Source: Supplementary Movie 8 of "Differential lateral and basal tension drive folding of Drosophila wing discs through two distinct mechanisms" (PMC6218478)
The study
The authors culture wing imaginal discs from Drosophila larvae, film the formation of two neighbouring folds in the future hinge region, the hinge-hinge (H/H) and hinge-pouch (H/P) folds, and use laser cuts, drugs and a 3D computer model to ask which mechanical forces shape them.

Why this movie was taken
It looks at the basal side of cells of the H/P fold region; a companion movie looks at the apical side. The living disc expresses Utr-GFP, which labels F-actin (white); the listed stock also carries Sqh-mCherry (myosin), not shown here. Top panel: X-Y view labelled Basal. Bottom panel: Y-Z cross-section; which way up it is shown is not stated, but for basal imaging discs were mounted basal side towards the objective. The arrows probably mark the H/P fold, as in the companion movie (the caption available is cut off). The printed clock runs from 0 to 960 s, about 20 s per frame. The scale bar is probably 10 µm, as in the other movies.

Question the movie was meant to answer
How do F-actin signal and cell shape at the basal side of H/P fold cells behave over time, if they change at all?

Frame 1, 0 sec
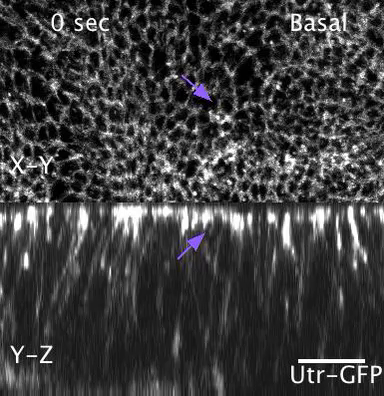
The wing disc epithelium is a single pseudostratified layer of very tall, thin cells. Each has an apical surface with junctions, long lateral sides shared with neighbours, and a basal end resting on extracellular matrix. Actomyosin under these surfaces, together with the matrix basally, sets their tension, and folding needs that tension to become unequal: a cell shortens if its lateral sides pull harder, and its basal end widens if basal tension drops. The movie asks whether the basal F-actin of H/P cells builds up, fades or pulses, and whether the basal ends change shape with it.

At the start, the basal cell ends form a closed mosaic, with F-actin tracing outlines only about 2–3 µm across if the bar is 10 µm. F-actin is denser and more punctate in a patch just beyond the arrow; this could be real enrichment or the optical plane cutting closer to the basal cortex there. In cross-section, F-actin is concentrated in an uneven band at what is probably the basal surface, and fainter, often slanted strands follow the lateral sides. The section matches cell ends along the edge of the surface view, roughly 14 µm from the arrowhead there, so the two arrows point at different cells. The basal surface looks flat. Deep signal, probably the apical surface, reaches slightly more basally near the arrow, so a shallow apical dip may already exist. One frame cannot tell stable F-actin from pulsing.

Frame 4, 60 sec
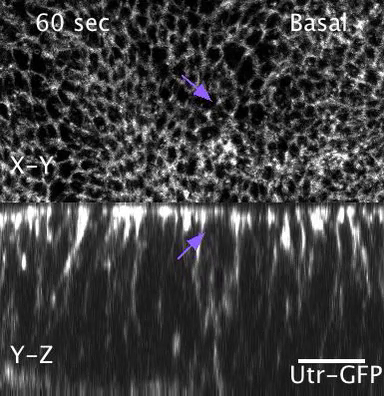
The F-actin at the basal ends is being rearranged within tens of seconds, while the basal surface as a whole holds its form. The dense spots beside the arrow fade within about 20 s, and the scattered patch just beyond them gathers into a compact cluster that is still there at 60 s. Turnover this fast fits actin filaments assembling and disassembling at the cortex, perhaps with local contraction. Some cell outlines near the arrow also look wider and cleaner, but a slight focus shift could produce that, so I would not call it basal widening.

In cross-section, the basal F-actin band persists and stays flat. Along the lateral sides, one slanted strand well to the side of the arrow brightens over 40–60 s, and a thinner one appears below the arrow. These may be lateral actin building up, which could raise lateral tension if myosin joins it, or tilted cell edges moving into the section. One minute cannot establish pulsing, and no basal fold is visible.

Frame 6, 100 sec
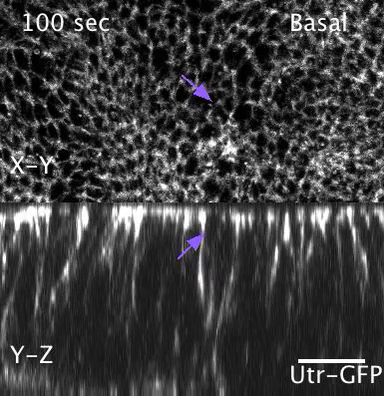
F-actin is building up along a lateral side of the cells at the arrow while the basal cortex beside it loses F-actin. The strand beneath the arrow, thin and faint at 60 s, brightens by 80 s, and by 100 s its brightest stretch lies several micrometres deeper. Over the same time the basal band within about 3.5 µm of the arrow falls to roughly half its starting signal, and in the surface view along the section an actin-poor area opens from 1–2 to 5–7 µm², about the size of one basal end. Actin may be shifting from basal to lateral cortex, or assembling and disassembling separately; a tilted cell moving through the section could mimic part of this. The strand meets a second one deeper down, possibly outlining a cell or small group that is broader basally and tapers toward the apical side. If myosin joins this actin, it would shorten these cells; the study attributes the H/P fold to raised lateral tension.

The strand well to the side of the arrow has meanwhile thinned, so lateral F-actin is dynamic outside the arrowed site too. The basal cluster persists, and the cell ends as a whole show no collective widening.

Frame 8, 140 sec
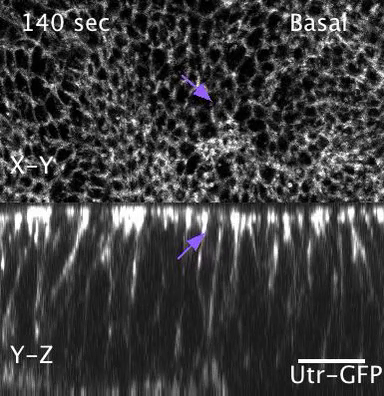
The lateral F-actin at the arrow proves to be a transient, and the basal cortex beside it recovers as it fades. At 120 s the upper strand has thinned, and the brightest spot sits deeper, where the strands converge. By 140 s that spot has faded, leaving a short segment near the arrow and a separate slender strand beside it. The actin-poor stretch of basal band, lowest at 100–120 s, has begun to refill, and the open area in the surface view shrinks from about 6 to 2 µm². This order fits actin moving between basal and lateral cortex, or local assembly alternating between them. A cell swaying through the section could mimic either. If myosin is engaged, such a pulse would tug on cell height only briefly, and one pulse does not show repetition.

The basal cluster beyond the arrow also loosens from compact spots at 100 s into a dimmer, granular patch at 140 s, so cortical actin there is turning over too. The basal surface stays flat, with no lasting change in the cell ends.

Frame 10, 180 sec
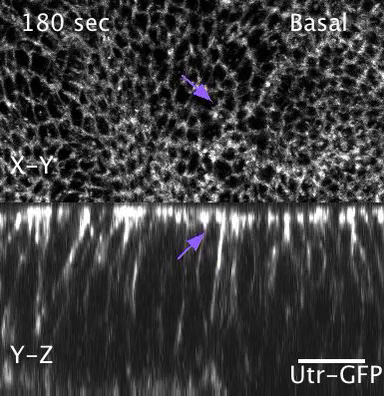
Lateral F-actin now builds up along a cell border about 2–3 µm from the arrowed one, just as the first accumulation finishes fading. This border continues the second arm of the tapering profile seen at 100 s, so the two accumulations probably lie on opposite sides of the same cell or small group. The slender strand brightens by 160 s, and by 180 s it runs unbroken from the basal band several micrometres into the tissue, strongest in its basal part. The basal stretch between the two borders has also regained its F-actin, slightly above the starting level. Build-up on one side and then the other, rather than one steady cable, fits local, asynchronous actin assembly. A border tilting into the section could still contribute. If myosin is engaged, each build-up would briefly add lateral tension, but no border has yet shown a second one.

The granular basal patch disperses by 180 s, and cell outlines appear where it lay. Cortical actin has probably disassembled or moved to the borders, though a small focus change could expose the same outlines. The basal surface stays flat, with no consistent widening of the cell ends.

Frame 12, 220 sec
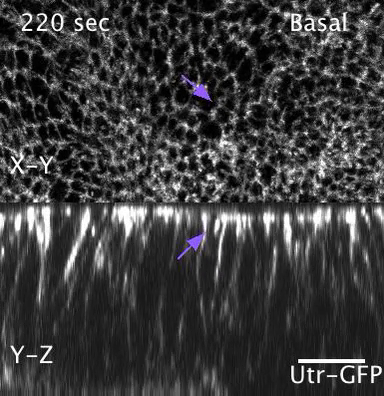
The F-actin build-up on the border beside the arrowed one is now receding: it stays strong through 200 s, then by 220 s the deeper part has faded and the strand is thinner and shorter, while its basal stretch persists. Loss of the deep part first fits local disassembly there or withdrawal toward the basal cortex, though a border tilting out of the section would look similar.

Another slanted border, well to the side of the arrow, strengthens over the same interval into a thick strand. Lateral actin is therefore still being redistributed between borders rather than confined to the presumed fold. At the arrow itself, F-actin extends slightly deeper from the basal band, perhaps the start of a second build-up, but too weak to call.

Basally, F-actin gathers again beyond the arrow, as streaks at 200 s and a compact granular patch at 220 s, close to where the earlier patch dispersed. That hints at recurrent cortical assembly, without establishing regular pulsing. The basal surface stays flat, with no sustained widening of the cell ends.

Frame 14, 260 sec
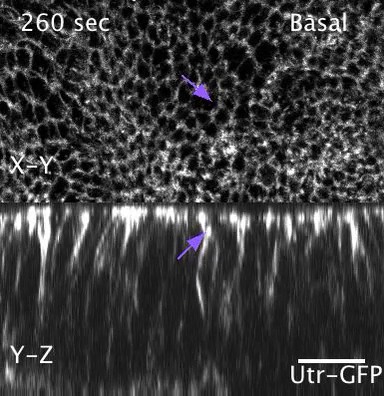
F-actin builds up a second time on the lateral side of the cells at the arrow, and the two borders flanking this profile draw together. The weak extension at 220 s becomes a thin, continuous strand by 240 s. By 260 s it is bright and kinked, reaching roughly 15 µm into the tissue if depth shares the scale. Its neighbour 2–3 µm away loses its strong basal part but also shifts toward it: about 9 µm deep, the gap between them narrows from about 3.0 µm at 220 s to 2.3 µm. The cell or small group between them is probably being squeezed or contracting, though a profile sliding through the section could look similar. The deep stretch is already visible at 240 s, before the upper part brightens fully, which favours assembly along the border over simple flow from the basal end. Two events at one site do not establish a rhythm.

The basal band beside the arrow is losing F-actin again as lateral F-actin rises, as it did near 100 s. Basally, the granular patch beyond the arrow persists, and the surface stays nearly flat. If myosin is engaged, this lateral actin could shorten the cells, but cell height is not measurable here.

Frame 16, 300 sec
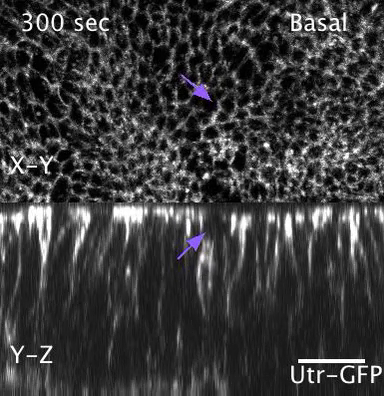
The profile at the arrow narrows and its basal end pulls out of the basal band, while F-actin stays high along its lateral sides. The flanking borders close from about 2.3 µm apart at 260 s to 1.5 µm at 300 s. By then the bright basal spot has shrunk to a thin remnant, and F-actin outlines a slender, spindle-shaped profile, probably one cell or part of one, whose basal tip lies about 5–6 µm into the tissue. Contraction of its lateral cortex could withdraw the basal end. So could mitotic rounding, in which wing disc cells enrich cortical myosin as their nuclei move apically [PMC7342018]; no nuclear marker tests this. A cell sliding out of the section is a third possibility.

The basal band over the profile drops to about a third of its 180 s signal. In the surface view at the same place, an actin-poor area opens from about 5 to 12 µm², the space of two to three ordinary cell ends. Basal F-actin loss and local opening therefore accompany this lateral build-up. The remaining band stays nearly level. The granular basal patch farther off loosens again into a network around small cell ends.

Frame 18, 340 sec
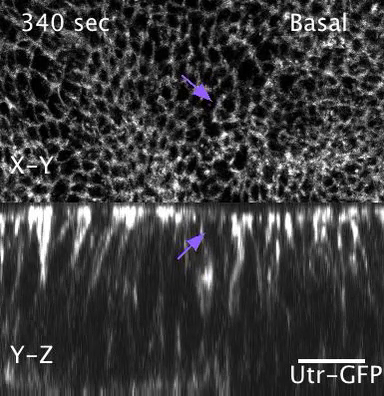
The spindle-shaped profile at the arrow condenses and moves apically, leaving an actin-poor opening at the basal surface. Its two borders brighten at mid-depth by 320 s, when lateral F-actin here is at its highest, then merge into one compact spot by 340 s. The F-actin is now centred about 2 µm deeper than at 300 s, and its basal tip about 9 µm in, if depth shares the scale. Withdrawal of a cell's basal end would explain the converging borders and the tip's retreat together. Apical actin flow along the lateral cortex, or a cell tilting out of the section, remains possible.

The basal band here stays nearly empty at 300–320 s and starts recovering by 340 s. In the surface view the actin-poor area reaches 15–16 µm², about three times an ordinary cell end, probably neighbours spreading over the vacated place or several ends losing cortical F-actin together. The basal surface there lies about 0.4 µm deeper than at the start, too little to call an indentation.

About 5 µm away, another border, bright in its basal 5–8 µm since about 260 s, becomes a continuous strand to the basal band, so this neighbour is active at the same time.

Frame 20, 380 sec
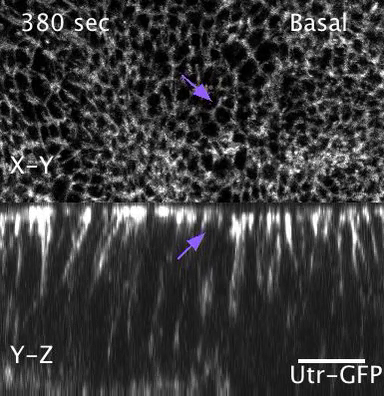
The second lateral F-actin build-up at the arrow is dying out at depth, as the first did, and the basal opening above it closes. The compact spot of 340 s stretches into a dimmer streak by 360 s, and by 380 s only a diffuse patch remains, centred about 2 µm deeper. Spreading while dimming suggests the actin network is disassembling as it moves apically, though a cell leaving the section could contribute. This event lasted about 160 s, roughly twice as long as the first, so the build-ups recur but look irregular.

The actin-poor stretch of basal band regains about half of its lost F-actin, and the open area in the surface view shrinks from 16 to about 5 µm². Basal F-actin loss and local widening were therefore brief and reversible, tied to the lateral event and not a lasting drop. A lateral pulse and a basal gap have now coincided twice here, which suggests the two cortices are coupled without showing which leads. The border about 5 µm away keeps a long strand but is dimming too.

Basally, F-actin gathers into wavy streaks just beyond the arrow. The surface stays nearly level.

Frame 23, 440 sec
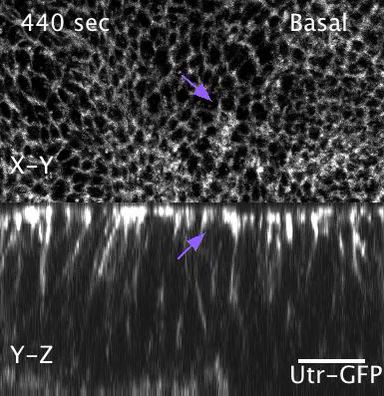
The basal cortex is shifting its F-actin between neighbouring cell ends, while lateral F-actin at the arrow falls to a low level. The wavy streaks beyond the arrow clump by 400 s, stretch into a ladder by 420 s, and by 440 s form a granular patch about 3 µm nearer the arrow, over ends that were open at 380 s. Larger cell ends nearby barely move, so tissue drift is unlikely to explain this. Actin is probably assembling in successive cells, or spreading as a cortical wave; a local focus change remains possible.

In cross-section, the diffuse deep patch is gone. A thin strand at similar depth is clear by 440 s, not visibly joined to the short basal one at the arrow, so I would not call it a third build-up. The border about 5 µm away thins at depth while its basal end broadens, suggesting actin is retained or reassembled basally. The surface stays level, without sustained basal widening.

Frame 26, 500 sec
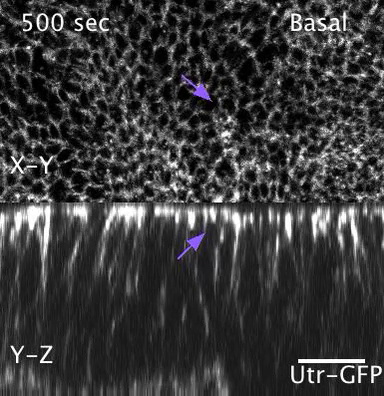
F-actin builds up on a lateral cell border about 2 µm from the arrow, and it starts below the basal cortex. By 460 s a strand has appeared several micrometres deep with no visible link to the basal band. By 480 s it extends basally, and by 500 s it has dimmed into separate segments. This deep-first order argues against actin always spreading from the basal end and favours assembly on the lateral cortex, although a border tilting through the section remains possible. At the arrow only a short basal strand is present, thinning by 500 s, while the deeper thin strand persists, so there is still no third build-up there.

Basally, the granular F-actin patch condenses into a bright cluster at 460–480 s, then shrinks and dims. A few micrometres beyond it, one cell end appears to widen while a neighbour narrows slightly, probably a local exchange of area. The basal surface stays level, with no collective widening or visible folding.

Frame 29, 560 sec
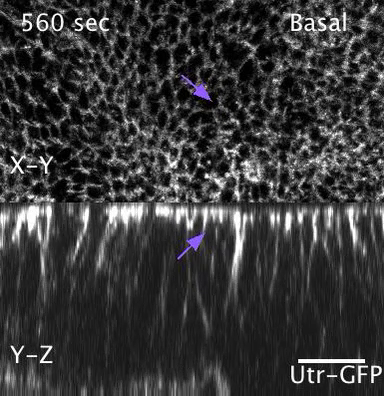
The border about 5 µm from the arrow builds up lateral F-actin again, more strongly than before, so repetition is not limited to the arrowed site. Its strand thinned at depth by 440 s. It now extends deeper by 520 s, becomes thick and bright by 540 s, and at 560 s stays strong to about 11 µm if depth shares the scale, with a fainter border converging on it. Growth from a bright basal end fits assembly or flow along the lateral cortex, though two borders coming into the section together could add signal. Meanwhile, the border about 2 µm from the arrow loses its segments. At the arrow, the basal strand strengthens only slightly, still unconnected to the deeper pair.

Basally, the cluster nearest the arrow disperses, while granular F-actin fills a cell end about 6 µm farther on that was open at 500 s, probably new cortical assembly. The surface stays level. Deep signal, probably the apical surface, still arches basally by 2–3 µm near the arrow, as it has since the start, so any apical dip there is not deepening; it is partly cut off by the section's edge.

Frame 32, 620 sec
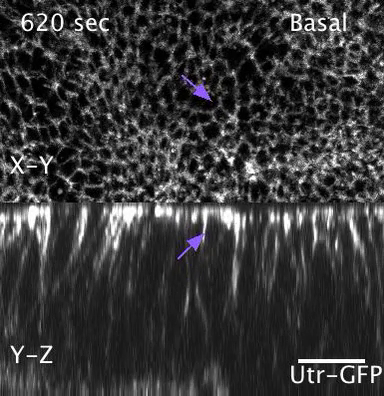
The cells at the arrow appear to begin a third lateral F-actin build-up, this time from the basal end. The short strand strengthens by 600 s and reaches about 5 µm into the tissue by 620 s, still unconnected to the deeper pair. The second build-up peaked near 320 s, so recurrence here would be irregular. A border tilting into the section could contribute. One strand of the deep pair brightens, and its upper end, near 17 µm at 460 s and 15 µm at 560 s, is now about 13 µm deep: this actin, or the border carrying it, is moving basally.

The border about 5 µm away moves the other way. Its thick strand resolves into two by 580 s, probably adjacent borders, then thins and dims, persisting at mid-depth. Between it and the arrow, the basal band gains a bright F-actin block by 600 s, through local assembly or actin returning basally.

Basally, the granular F-actin beyond the arrow condenses into a compact cluster by 600 s beside open cell ends, suggesting local contraction of the cortex. The basal surface stays level, without collective widening. The deep arch is slightly shallower than before but still present.

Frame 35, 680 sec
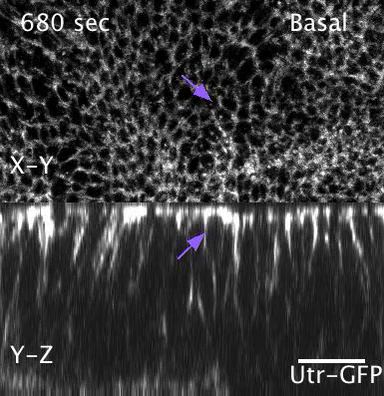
The third lateral F-actin build-up at the arrow persists but stays thin. The strand holds through 640 s, is weak below the arrow at 660 s, and by 680 s carries a segment that extends it to about 7 µm, shorter than the first two build-ups. Deeper, a slender strand appears about 1–2 µm to the side. One of the separate deep pair brightens, and its upper end rises basally from about 13 to 11 µm deep. That is opposite to the apical shift of the second build-up, so lateral actin or the cells carrying it can move either way; unfilled gaps also leave room for independent assembly at different depths, or borders entering the section.

The border about 5 µm away loses its deep F-actin while its basal stretch stays strong. Between it and the arrow, the basal band fills in until nearly continuous, suggesting renewed cortical assembly.

Basally, the compact cluster dims, while a granular patch nearer the arrow forms by 660 s and resolves into a chain along cell borders by 680 s. Small puncta also appear inside several cell ends, perhaps medial actin or a slight focus change. The surface stays level, without collective widening.

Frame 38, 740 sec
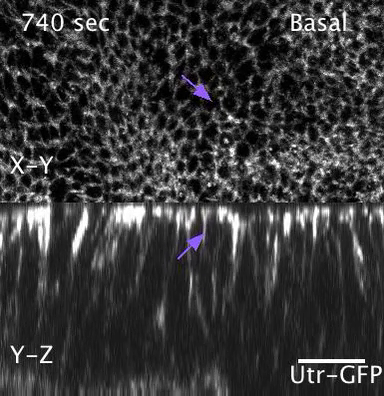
The cells beside the arrow lose part of the basal F-actin they had just regained, so that refilling was another transient, not a lasting rise in basal cortical actin. By 740 s the bright band between the arrow and the border about 5 µm away has a gap again, while two short strands strengthen 2–4 µm on the arrow's other side. The strand at the arrow stays thin and faint.

A slanted border about 19 µm away thickens steadily into a strong strand through 740 s, again showing large lateral build-ups outside the arrowed site. Deep in the tissue, about 6 µm from the arrow, an isolated segment brightens without a visible basal link; this favours local lateral assembly, though tilting borders could mimic either change.

Basally, the chain of F-actin beyond the arrow breaks into scattered spots. A central punctum remains inside one cell end from 720 to 740 s, supporting medial actin there. The surface stays level, without collective widening.

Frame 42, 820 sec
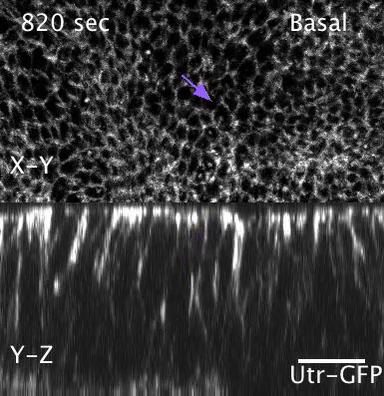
The border about 5 µm from the arrow enters another lateral F-actin build-up, so recurrence there is now better supported, though still irregular. Its basal end and the adjoining basal cortex thicken together by 780 s. By 820 s the basal block has shrunk somewhat, while the strand is bright to about 10 µm deep, if depth shares the scale. That order fits F-actin spreading apically from the basal cortex, or successive assembly along the lateral cortex, although two borders tilting into the section may add signal.

At the arrow, the basal strand stays thin and fades, while the separate deep pair persists. The slanted border about 19 µm away stays strong and gains F-actin deeper down, splitting into two close strands by 820 s, and its neighbour nearer the arrow recovers. Lateral build-ups here and at the 5 µm border therefore overlap in time, while the arrowed site is quiet.

Basally, the earlier central punctum fades by 780 s, but puncta appear inside several nearby cell ends by 820 s. These are probably short-lived medial actin foci, though a focus shift could contribute. The surface stays nearly level, without collective widening.

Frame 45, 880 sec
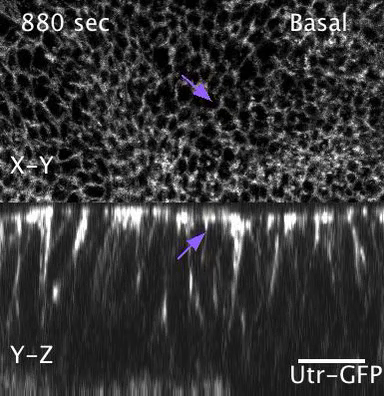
The border about 5 µm from the arrow keeps its lateral F-actin while its basal end gains more. Its strand resolves into two by 840 s, probably adjacent borders, and dims partly at depth, but the deep signal rises again by 880 s as a broad basal block forms above it. Sustained or renewed assembly from basal and lateral cortex together would fit, though tilting borders could contribute.

About 11 µm from the arrow, a border that carried mid-depth F-actin at 740 s and had almost lost it at 820–840 s brightens again by 860 s, another site where lateral F-actin recurs. At the arrow, only a short basal wedge of F-actin brightens by 880 s, too shallow to call a fourth build-up.

Basally, granular F-actin regathers beyond the arrow by 860 s, and puncta persist inside one cell end to 880 s while others clear. The basal band from the arrow to about 8 µm away begins to lie slightly deeper. The shift is a fraction of a micrometre and partly shared by the rest of the field, so slow settling of the tissue or stage may explain most of it. There is no collective widening.

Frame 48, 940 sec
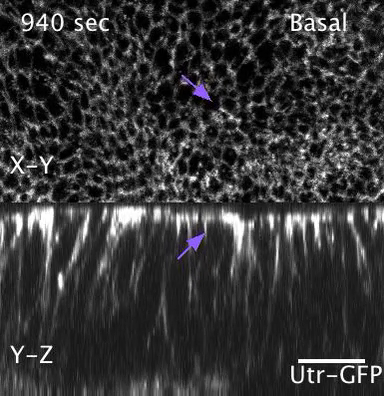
The border about 5 µm from the arrow reaches a new peak of lateral F-actin. Its two strands brighten into one thick strand reaching about 10 µm deep by 900–920 s, if depth shares the scale. By 940 s the deep part splits and fades while the basal part stays strong. Renewed assembly from retained basal actin is plausible, but borders swaying into the section could contribute.

At the arrow, the basal wedge fades to a thin strand, so no fourth build-up follows; the deep segments also dim. About 19 µm away, a compact deep spot moves roughly 1.5 µm basally as the slanted strand lengthens toward it, which argues against purely apical actin movement unless the cell itself shifts.

Basally, granular F-actin persists and a streak gathers just beyond the arrow. The basal band from the arrow to about 8 µm away now lies 0.7–0.9 µm deeper than around 740–780 s, against 0.2–0.6 µm in the flanking tissue, with a slight notch beside the 5 µm border. The local part is a few tenths of a micrometre, so it is a hint of a shallow basal dip at most. There is no collective widening.

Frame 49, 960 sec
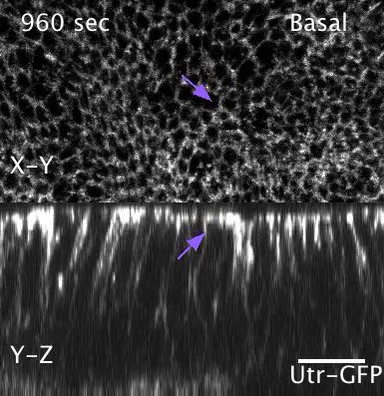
The neighbouring lateral border, about 7 µm from the arrow, now takes its turn: its strand, rising since about 900 s, becomes bright by 960 s, with its strongest spot several micrometres below the basal band, while the 5 µm border stays strong basally. Assembly on the lateral cortex would fit, but a border tilting into the section would look similar. The basal gap between the arrow and the 5 µm border largely refills with F-actin, and the slight notch persists. About 19 µm away, the deep spot stays put, so its basal movement did not continue.

Over the 16 minutes, basal F-actin gathers and disperses locally. Surface signal falls by about a fifth, similarly near and away from the arrow, which is probably bleaching. Lateral F-actin builds up repeatedly and irregularly. At the arrow, the two strongest build-ups coincided with basal F-actin loss and a brief local opening of the basal mosaic, both reversed within about 100 s. Median basal cell-end area stays at 4–5 µm² there, and the basal surface shifts by less than 1 µm. This fits intermittent lateral tension, the study's proposed driver of the H/P fold, but tension and myosin are not measured here.

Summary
Wing disc cells are tall and thin, and actomyosin under their basal and lateral surfaces helps set the tension that holds or folds the sheet. Here F-actin is in constant turnover while tissue shape barely changes. Along lateral borders it builds up over tens of seconds, often reaching 10 µm or more into the tissue, then fades. At the arrow, build-ups peak at 80–100 s and near 320 s, with a thin, shorter one at 600–700 s. Both strong events come with loss of basal F-actin beside the arrow. In the second, two borders draw together from about 3 µm apart to less than 1 µm, the F-actin-rich profile between them moves apically, and an actin-poor area of about 15 µm² opens basally, closing by 380 s. A border about 5 µm away builds up around 260–360, 520–580, 820 and 900–920 s. Sites are sometimes in step and sometimes not. The basal surface stays nearly level to 960 s. If myosin engages this actin, cells would feel intermittent lateral tension, the study's proposed driver of the H/P fold.

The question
Largely answered at the level of F-actin and shape. Basal F-actin fluctuates locally: granular patches form by 220, 440 and 600 s and later disperse, and the basal band beside the arrow dips at 80–120 and 280–340 s and refills. Surface signal falls by about a fifth everywhere, so this is probably bleaching and no loss specific to the fold. Basal cell ends keep a median area of 4–5 µm² near the arrow, with no collective widening or constriction; local opening occurs but reverses within about 100 s. The basal surface shifts by less than 1 µm late in the movie, partly with the whole field, and the presumed apical dip does not deepen. A single section cannot fully exclude cells tilting through it, and 16 minutes cannot exclude slow basal change.

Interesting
1. At the arrow, basal F-actin falls when lateral F-actin rises, a relation not seen as strongly at other sites measured. Lateral contraction may withdraw a cell's basal end, or actin may be shared between the two cortices. A cell rounding for mitosis is an alternative, because wing disc cells enrich cortical myosin as their nuclei move apically [PMC7342018]. Confidence is moderate for the coincidence and low for the cause, with only two strong events. Following single marked cells in 3D with Sqh and a nuclear marker would decide.

2. Lateral F-actin can appear deep first (460 s) or grow from the basal end (600–620 s), and can shift apically (300–380 s) or basally (460–700 s). Build-ups also occur about 19 µm away. Lateral pulsing may be general, with the fold placed by its strength or frequency. Confidence is moderate for the occurrence, low for the meaning. Measuring build-ups, myosin and cell height across fold and non-fold regions would test it.

3. F-actin puncta appear inside some basal cell ends (680–880 s). They could be medial actomyosin or matrix-adhesion foci. Confidence is low, because focus may contribute. Co-imaging Sqh, or integrin or talin, with basal area would distinguish these, and reducing integrin would test dependence on adhesion.

